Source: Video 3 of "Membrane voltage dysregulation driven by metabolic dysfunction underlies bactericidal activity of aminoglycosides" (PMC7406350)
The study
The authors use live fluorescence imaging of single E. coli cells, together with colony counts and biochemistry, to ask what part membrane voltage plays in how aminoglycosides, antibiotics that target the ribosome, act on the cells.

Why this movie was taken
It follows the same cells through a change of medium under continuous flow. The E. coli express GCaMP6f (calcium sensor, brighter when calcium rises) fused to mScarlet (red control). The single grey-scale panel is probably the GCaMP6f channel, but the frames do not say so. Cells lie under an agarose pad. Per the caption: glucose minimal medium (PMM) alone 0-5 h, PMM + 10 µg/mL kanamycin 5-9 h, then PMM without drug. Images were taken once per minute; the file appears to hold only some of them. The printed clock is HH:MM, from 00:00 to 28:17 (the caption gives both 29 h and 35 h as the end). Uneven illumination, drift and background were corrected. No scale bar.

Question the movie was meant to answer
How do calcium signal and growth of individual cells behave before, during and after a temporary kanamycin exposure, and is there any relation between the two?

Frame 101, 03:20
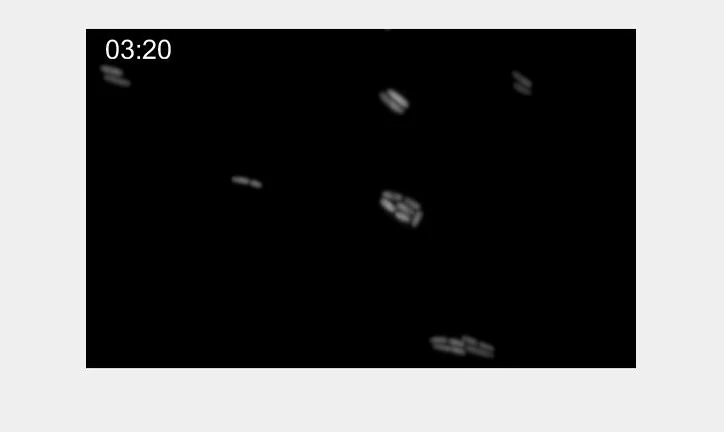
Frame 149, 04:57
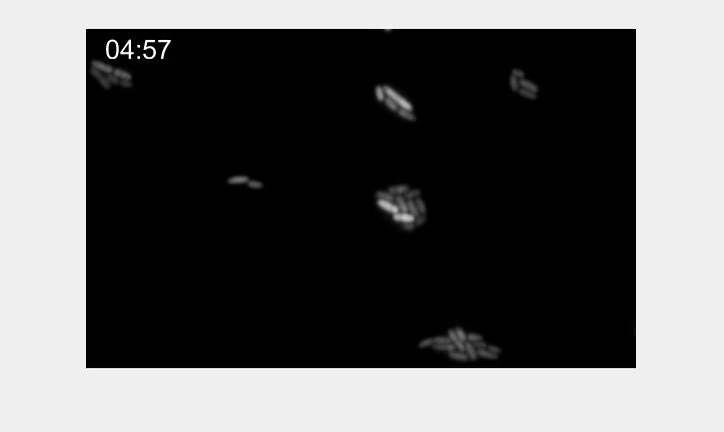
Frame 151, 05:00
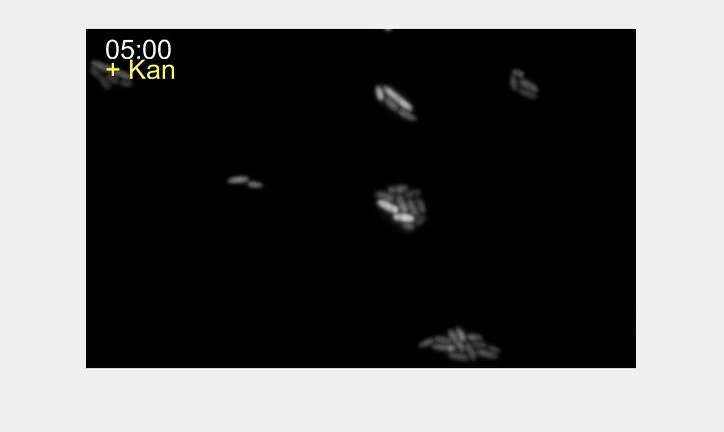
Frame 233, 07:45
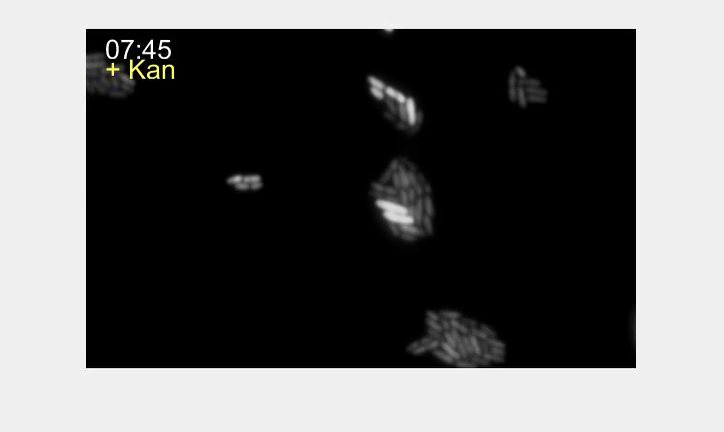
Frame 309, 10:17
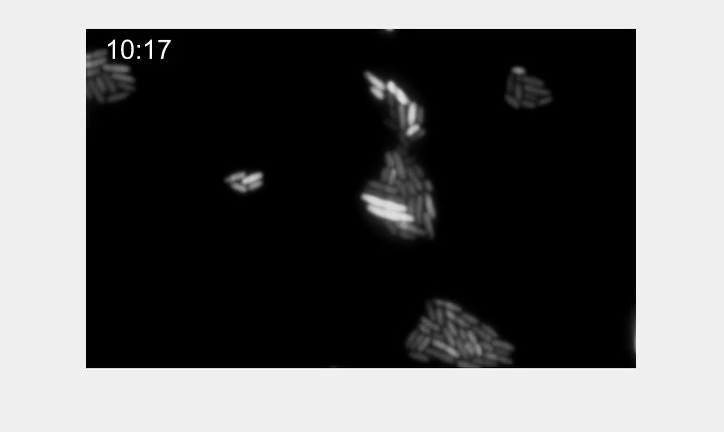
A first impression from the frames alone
Both lineages that regrow come from, or first appear as, the bright minority; no dim cell is seen to found a growing lineage. The notes conclude that steady brightness predicts neither outcome. That holds for bright cells taken one by one, but the asymmetry is worth testing. The central survivor was bright and slow before kanamycin. The right-edge survivor is very bright whenever it can be seen. The many dim, fast-dividing cells all appear to arrest. Brightness may therefore be necessary or enriching without being sufficient. A plausible reason is that bright cells are slow growers that accumulated undiluted sensor, so brightness would report low pre-drug growth or translation rather than calcium. Raised resting calcium or a different membrane voltage that limits drug entry is the alternative. Only two lineages survive, and the right-edge cells are out of view before the drug, so this is suggestive only.

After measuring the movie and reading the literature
One regrowing bacterium was unusually bright beforehand
In a film of bacteria given a temporary antibiotic dose, the only cell that can be followed all the way to regrowth was among the two brightest of 38 and was dividing slowly before the drug, but its equally bright neighbour did not regrow, so one case cannot show that brightness matters.

The tests that would settle this could not be run: only one surviving lineage can be traced to before the drug, and the red control channel is not shown. The one related test available, whether slow cells are brighter in the drug-free movie, gave a weak, non-significant trend (rho -0.13 to -0.30, p 0.17-0.49).

What is seen. The traceable founder sits in the central group. At 04:57 it is one of the two brightest of 38 marked cells (179, neighbour 186). Of 4 bright cells, 1 regrew; of 34 dim cells, none was seen to, though 9 of those lie in the crowded central group where a hidden founder cannot be strictly excluded. One founder drawn at random would be bright with probability 4/38, about 11%, in a test chosen after the outcome. The founder stayed undivided from 03:20 until about frame 541 and lengthened 1.3-fold during drug, while the dim lowest group enlarged about 2.7-fold by area and then stopped. The dimmer cells that later fill the centre appear to be progeny of the filament's inner half.

What goes against the claim. The right-edge survivor cannot be counted: before the drug it is outside the frame, and the rising glow may mean approach or brightening; its later rim is bright but its interior dim. The founder's neighbour, probably its sister, was as bright and undivided, lengthened more in drug (1.7-fold by frame 249 against 1.2-fold), and still arrested. The other two bright cells arrested too. At 02:44 the likely mother was no brighter than a cell whose descendants stayed dim. In Fig 3-figure supplement 1A the marked survivor is not the brightest of its group.

What is untested. That brightness means undiluted sensor is inferred from its constitutive promoter, from the pair brightening as it stayed undivided and from progeny dimming; raised calcium is not excluded. That slow division helped survival is untested. The authors' predictor, calcium transients, cannot be tested here, because after about frame 201 the brightest cells sit on the display ceiling; the pre-drug ranking is unclipped.

The paper reports 35 recovered cells of 1727, none with drug-induced transients. I found no discussion of starting brightness, which its normalisation removes, although Fig 3A and 3B show bright recovered examples. Slow, reporter-rich cells surviving a different stress are known (PMC6297224), as is filamentation before renewed division (PMC12074638). I judge this one suggestive case of a known kind.

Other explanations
1) Chance: 4/38 = 11% for a bright founder, 2/38 = 5% for the top two, post hoc. About 40% that nothing more is needed for the survival link. Against: bright recovered cells also in Fig 3A and 3B, but those are chosen examples, and fig supp 1A goes the other way.
2) Raised resting calcium or altered voltage limiting drug action: about 10%. For: GCaMP reports calcium. Against: brightness builds over hours as undivided protein would; an equally bright neighbour arrested. No ratio image, so untested.
3) Absence of drug-induced transients, the paper's own predictor (35 recovered of 1727, none with transients): not exclusive of the above. Here, normalised moving SD after drug is 0.008 in survivor, 0.018 in neighbour and 0.016 in a bright arrested top cell, against 0.04-0.09 in dim and left cells, but the three quiet cells sit on the display ceiling. Untested.
4) Display artefact: rejected for the pre-drug ranking (frame 149 unclipped); open for the right-edge colony.
5) Uneven illumination: rejected for the central case, since dim cells touch the bright ones.

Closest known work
Nearest opened: PMC6297224 (passages). E. coli surviving peroxide had slower growth and higher RpoS reporter beforehand (growth AUC 0.91), and less dilution raises the reporter. Same logic; different stress and reporter. Left as new: only that the one traceable kanamycin survivor here fits it.
PMC7406350 (source, opened): same data; recovery goes with lack of transients; brightness not analysed.
PMC12074638 (passages): E. coli persister histories; many grew before drug, some filament after exposure and then divide. Same course; ampicillin and ciprofloxacin, no calcium sensor.
PMC9173744 (opened by search words, only reference-list hits; title says fast growth reduces antibiotic accumulation): opposite direction, so slow growth is not protective for every drug.
PMC5042079, PMC2377270 (search abstracts only): fluorescent-protein dilution marks replication.
PMC8084331 (abstract only): low-ATP cells survive ampicillin.

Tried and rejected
Automatic segmentation merged touching cells (7-15 objects at frames 101-149), so 38 axes were hand-placed. First edge measurement was spoiled by the grey border and redone. Area curves for the left and upper-left groups are unreliable because the boxes missed or clipped cells. The length reading for the neighbour at frame 101 (29 px) ran into an adjacent cell and was dropped. Transient comparison rejected because of the display ceiling. A search for a dim founder in the lowest, right and upper-left groups found none; the same views do show the central regrowth.

